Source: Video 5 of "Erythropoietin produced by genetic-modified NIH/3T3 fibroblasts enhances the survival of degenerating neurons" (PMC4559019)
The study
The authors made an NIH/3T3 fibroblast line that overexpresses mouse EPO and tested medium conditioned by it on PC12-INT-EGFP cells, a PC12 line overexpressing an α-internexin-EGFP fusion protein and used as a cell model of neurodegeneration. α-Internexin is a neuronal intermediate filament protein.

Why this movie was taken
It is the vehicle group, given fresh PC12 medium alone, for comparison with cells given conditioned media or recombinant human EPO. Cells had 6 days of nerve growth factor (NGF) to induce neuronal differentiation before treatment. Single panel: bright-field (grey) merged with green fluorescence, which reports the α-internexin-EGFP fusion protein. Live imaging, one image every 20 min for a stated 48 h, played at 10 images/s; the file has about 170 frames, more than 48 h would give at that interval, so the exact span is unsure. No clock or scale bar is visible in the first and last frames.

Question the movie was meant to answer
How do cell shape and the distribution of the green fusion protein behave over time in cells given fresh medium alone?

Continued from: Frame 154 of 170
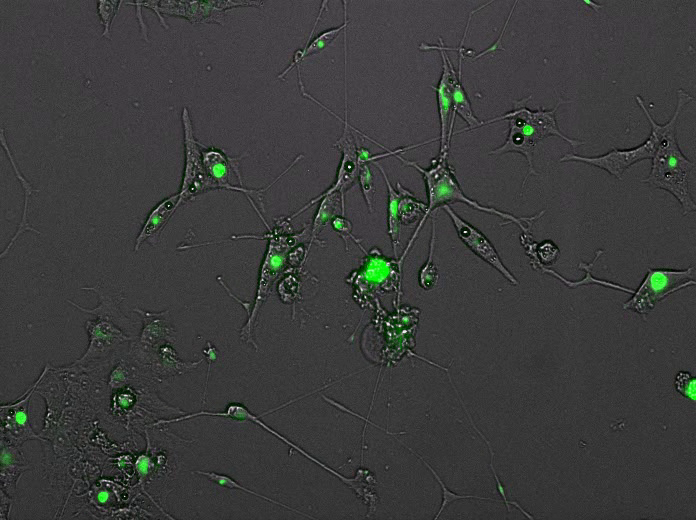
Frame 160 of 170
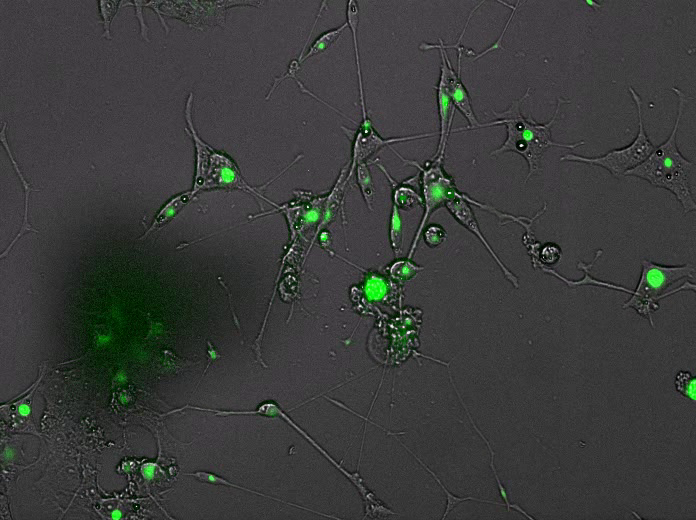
The cells are pulling their bodies along neurites faster than they dismantle their adhesions, so α-internexin-EGFP masses move while trailing processes stay behind. The left-hand spread cell crawled steadily toward the network above, its mass near the front, drawing its rear into a thin process still anchored at the old foot. Actomyosin rear contraction probably drives this. The neurite piece beside that foot was left detached. The small teardrop cell below the diffuse-signal cell recoiled upward within about 20 min, then rounded, which suggests stored tension released by failed adhesion. The spindle to its right moved toward the same cell more gradually.

Beside the central sphere, a small smooth body with its own mass became distinct after about 1.7 h. A previously overlapping neighbour, perhaps the round cluster cell, seems likelier than division, since no furrow or blebbing is visible, unlike in the earlier divisions.

The respread right-hand cell stays flat, so its recovery is holding; the lower sphere is too far out of view to judge. The lysed remnant keeps its speckles. The haze over the lower-left cells is a passing out-of-focus object, not new protein.

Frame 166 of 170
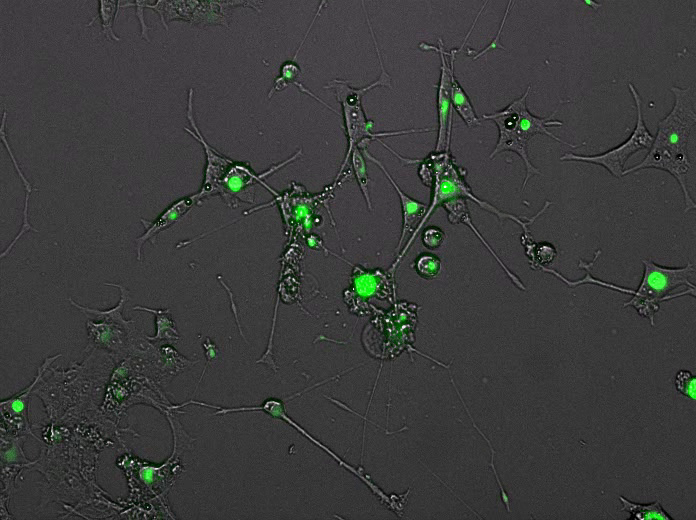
Fast release and recoil of adhesions dominate this interval. The upper spindle cell, steady until about 1 h, snapped into a small round body within 20 min, probably by elastic and actomyosin recoil. More gradually, the cell at the top edge slid its body down its vertical process and joined the network below, leaving a thin strand behind. The small body beside the central sphere let go and rounded with its own α-internexin-EGFP mass, which supports an overlapping neighbour rather than division.

Masses again follow cell shape: the long mass beside the diffuse-signal cell became compact as its cell widened along that cell's lower process. The diffuse-signal cell itself gained a brighter, rounder patch by about 1.3 h; contraction could have gathered its protein, but a refractile body moved onto the same spot.

Beside the left-hand spread cell, the narrow connecting body retracted into blebs and a beaded strand; injury is possible, but so is contraction. The bottom spindle cell vanished within one interval, probably by detaching. The central sphere and lysed remnant persist.

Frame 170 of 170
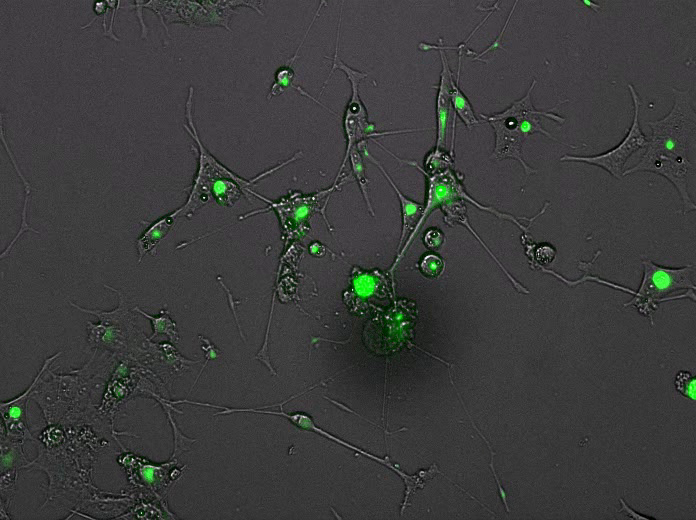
The network ends the movie still under tension, with cells pulling along fixed processes and carrying their α-internexin-EGFP masses. The bottom cell, steadily over about 1.3 h, slid its body along its long process while the far end fanned into a branched, growth-cone-like foot, so traction and process remodelling still work. The spindle in the upper-left group likewise moved its mass toward its free tip and shortened. Its rounded neighbour's mass shifted across the flat cell but stayed compact. The top cell of the upper chain narrowed as its upper process swung sideways, mostly within 20 min, probably after adhesion failed.

The small body below the left-hand spread cell separated and rounded with its own patch. The fluorescent cell at the lower-right edge left view within one interval, by recoil or detachment.

The central sphere persists; the lysed remnant's dimming is a passing shadow. Here, aggregates coexist with motility and recovery, alongside one clear lysis; this movie alone cannot show what EPO would change.

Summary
NGF-treated PC12 cells anchor neurites to the substrate and to each other, while presumed actomyosin tension and adhesion turnover let them pull, round and respread. Times assume 20 min per frame, giving about 56 h; if the stated 48 h is right, all times shorten by about 15%. At the start, most cells held α-internexin-EGFP in one compact mass in the cell body, with little in the neurites. Over the movie these masses travelled with their cells. The large central cell rounded by about 8 h around a dense load and never fully recovered. Probable divisions occurred at about 21–22 h (small spindle cell), 22–23 h (right-hand polygonal cell and a cluster cell) and 30–32 h. From about 23 h, the triangular cell, whose signal was diffuse, sent protein into its processes. It retracted them from about 41 h, swelled abruptly at 45 h and lysed by about 46 h, losing most of its fluorescence. A bright right-hand sphere respread by 49 h after about 33 h round. At the end, many cells were still moving and neurites were still being remodelled.

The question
The movie answers this partly. In fresh medium, cell shape is unstable but often recovers: cells round, crawl, retract and respread, although much of the original neurite network is lost or rearranged (frames 1, 67, 136, 170). Some of the rounding is mitotic (frames 63–70, 91–97). Most fusion protein stays in compact masses in cell bodies throughout, loosening for a time in several dividing cells. Diffuse cells differ: protein entered the triangular cell's processes (frames 76, 101), was drawn back (125–136) and was largely lost at lysis (136–144). One clear lysis in one field does not give a death rate, and detached cells have unknown fates. The aggregates' nuclear position, the cause of death and any EPO effect cannot be judged without markers, replicates and the treated groups.

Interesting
First, the fusion protein may exist in mobile and trapped pools. About 70% of the displayed signal left the lysing cell within 40 min while speckles remained to the end, and masses elsewhere deformed but did not merge when cells pressed together. I am fairly confident of two pools, but not of their structure. FRAP, detergent fractionation and electron microscopy would test this.

Second, long rounding need not mean death. One bright sphere respread after about 33 h, apparently after touching a neurite. Recovery is clear; contact as the trigger is a guess. Viability dyes, with beads or adhesive spots placed against round cells, would test it.

Third, several cells divide despite NGF, and dividing cells treat the fusion protein in two ways. In three divisions the mass dispersed and reformed as smaller patches, shared about two to one in the small spindle cell. In the right-hand polygonal cell it stayed compact and passed whole to one daughter (frames 67–72), as aggresomes do in other mammalian cells (PMC1750924). I am confident of the divisions and of the uneven inheritance at that moment, but a third body beside those daughters (frames 85–113) is unexplained. A histone marker, faster imaging and lineage tracking would settle it, and show whether aggregate-free daughters survive longer.

